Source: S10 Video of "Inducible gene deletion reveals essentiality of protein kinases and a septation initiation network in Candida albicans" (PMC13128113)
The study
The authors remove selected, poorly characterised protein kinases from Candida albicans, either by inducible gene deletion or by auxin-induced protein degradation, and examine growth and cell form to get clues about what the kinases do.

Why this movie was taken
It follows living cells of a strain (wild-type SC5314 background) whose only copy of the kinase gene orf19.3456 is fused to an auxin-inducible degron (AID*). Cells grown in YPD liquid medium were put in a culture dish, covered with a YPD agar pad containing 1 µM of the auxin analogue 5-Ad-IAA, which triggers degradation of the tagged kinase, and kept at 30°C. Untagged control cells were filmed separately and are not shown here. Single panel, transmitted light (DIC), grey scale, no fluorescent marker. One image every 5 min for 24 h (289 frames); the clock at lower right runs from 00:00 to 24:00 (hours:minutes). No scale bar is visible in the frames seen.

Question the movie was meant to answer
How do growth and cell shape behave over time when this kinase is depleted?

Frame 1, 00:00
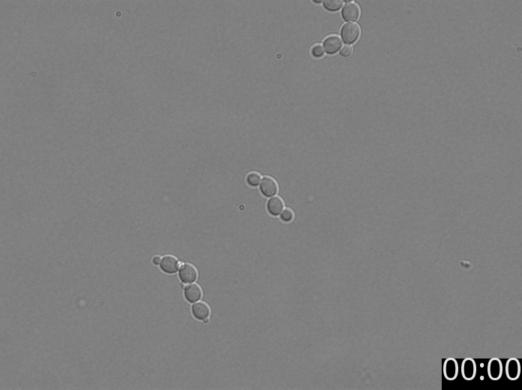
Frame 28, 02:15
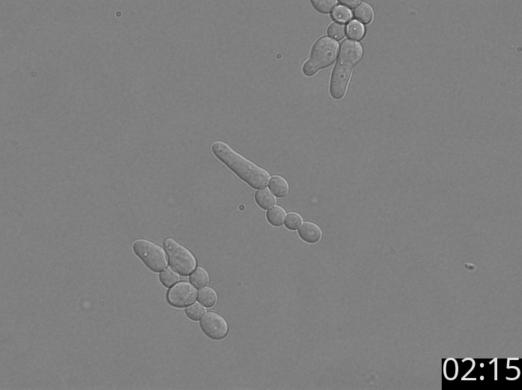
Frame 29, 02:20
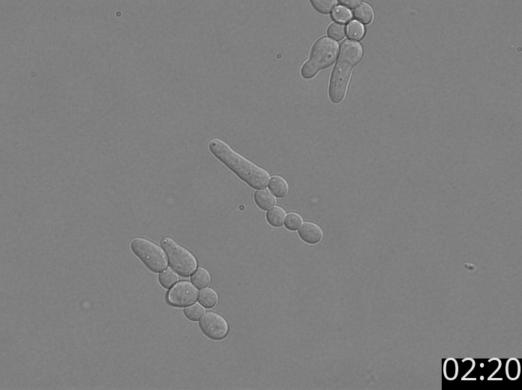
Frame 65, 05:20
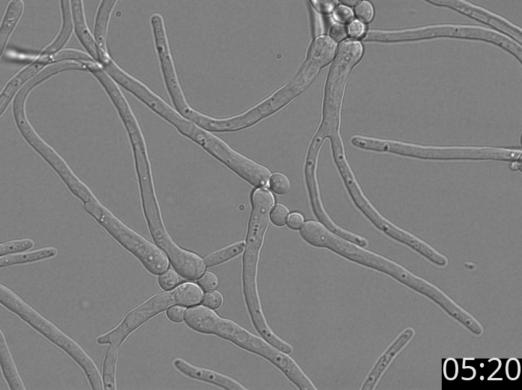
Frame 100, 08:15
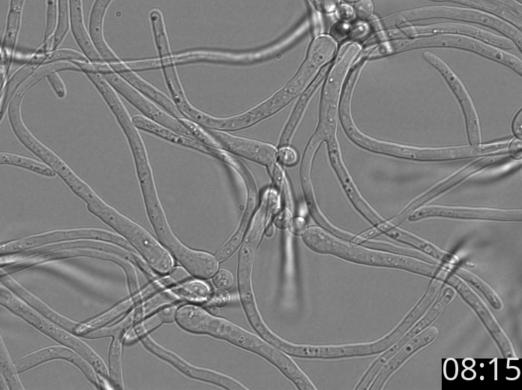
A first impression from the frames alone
Growing tips fork into two. Seen: an upper tube splits at its apex by 03:05 and both arms keep growing at similar width. A lower tube forks by 03:45, with one arm stalling and apparently resuming by 06:20. Established: C. albicans hyphae usually branch laterally behind the tip. Inference: the apical polarity zone splits when polarity is not resolved to a single winner, possibly because the kinase normally limits Cdc42 sites or because the cycle stall leaves excess polarity material.

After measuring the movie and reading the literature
Wide growing tips split into narrower hyphae
When this Candida kinase, its partner protein or the related kinase Dbf2 is removed, the cells first make wide tubes, and in a minority of them the blunt tip notches into two or three thinner points, most often with only one of them growing on.

Whether forking is commoner here than in normal hyphae could not be tested, because no movie of normal hyphae exists; nor was any polarity marker filmed. What follows is about shape.

After orf19.3456 is destroyed, buds grow into wide tubes that become thin hyphae. Two of about nine traceable tubes fork. Both forks are real. In the upper tube the apex flattens at 02:50, is square at 02:55, notched at 03:00 and double by 03:05. The lower tube notches at 03:40; one arm grows on while the other stalls for over an hour and is growing again by 06:15. The apex itself divides; these are not side branches.

In the upper tube the apex broadens from about 17-18 to 22 px just before notching. Its arms match each other but are narrower than the trunk, about 13 against 18 px, and one neighbour that never forked narrows equally. Each arm advances faster than the parent tip (about 6-7 against 4.6 px per frame), but being thinner they add only about 1.2 to 1.5 times the volume (estimate, one tube). Forking therefore looks like one version of a broad growth zone giving way to hypha-sized ones. Trunk width did not predict which tubes forked (18.2 and 16.0 px forked; 18.0 and 17.0 did not).

Three other movies show related tips. One dbf2-depleted tip passes through a three-pointed stage, then one arm grows on while the others stay short. One of four orf19.193-depleted tubes has corner horns of which one stalls; others step down, and one tapers gradually. At least two tubes of the orf19.3456 deletion show notched tips with stalled horns. Thus both arms growing from the start is seen in only one event. Control cells remain yeast and make no tubes; sampled frames of the Elm1-like mutant show no clear forks.

Recurrence after loss of three proteins argues against a special role of this kinase in counting Cdc42 sites. Division of a polarity zone is a reasonable but untested inference; misplaced septins, which the paper reports, may contribute.

The paper prints forked tips in Figs 7B and 8B without comment in the text read; fixed cells in S11 Fig show no clear fork. Swelling followed by filaments is known for Cdc15 depletion, and tip-branching in Ashbya (abstract). What remains new is the notching itself in these Candida mutants. A polarity reporter filmed through 02:45-03:10, scored over many tubes and beside serum-induced hyphae, would settle it.

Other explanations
1. This kinase directly limits the number of Cdc42 sites. For: occurs after its loss. Against: similar horns follow loss of Dbf2 and orf19.193, and most tubes keep one tip. About 0.1; untested. 
2. Excess growth material during a cell-cycle stall, with no size switch. For: large tubes precede forks and volume growth rises somewhat. Against: a non-forking neighbour narrows at the same stage. About 0.15. 
3. Lateral branch just behind the tip. Against: consecutive frames show the apex notching. Below 0.05. 
4. Contact or pad pressure stops the apex, which restarts off centre. For: confinement under agar; Candida tips respond to contact (PMC4371639, abstract only); the upper-left tube of S10 turns where it meets another hypha. Against: no visible obstacle at either fork when it starts. About 0.1. 
5. Septin mislocalisation frees the tip boundary. For: paper reports Cdc3 absent or misplaced in these hyphae (Fig 7C). Against, weakly: the Elm1-like depletion also misplaces septin without forks in sampled S8 frames. Not excluded; may be part of the main explanation. 
6. Ordinary hyphal behaviour at the same rate. Not testable here.

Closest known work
PMC13128113 (opened, source): same cells; prints forked tips and reports aberrant cells then thin hyphae; does not describe the fork in the parts read. 
PMC5995815 (opened by word search): nearest other paper. Cdc15 depletion gives cells that swell from 4.14 to 6.57 µm wide and then filament. Same swelling-then-filament order. The passage returned does not describe tip forks; the whole paper was not read. What is left as new is only the frame-by-frame notching of the wide apex and the narrower arms. 
PMC4149541 (abstract only): tip-branching in Ashbya gossypii, defective in Rho2 mutants; the same kind of event in a different fungus. 
PMC7554666 (abstract only): rsr1 loss in Candida alters Cdc42 placement and branching frequency; no mention of tip splitting after mitotic-exit loss.

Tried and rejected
Width predicting fork number: rejected as unsupported (forked 18.2, 16.0 px; unforked 18.0, 17.0 px). Both arms persisting in dbf2: rejected on rechecking checks, as the lower arm stays short. Two of eleven width readings were discarded because of adjacent tubes. The debris mark for a drift check was too faint, so drift was judged only from the stable crotch. A bifurcated-looking S8 tip was read as budding or constricted pseudohyphal growth; not a full survey. Fork frequency was not compared statistically: too few events.

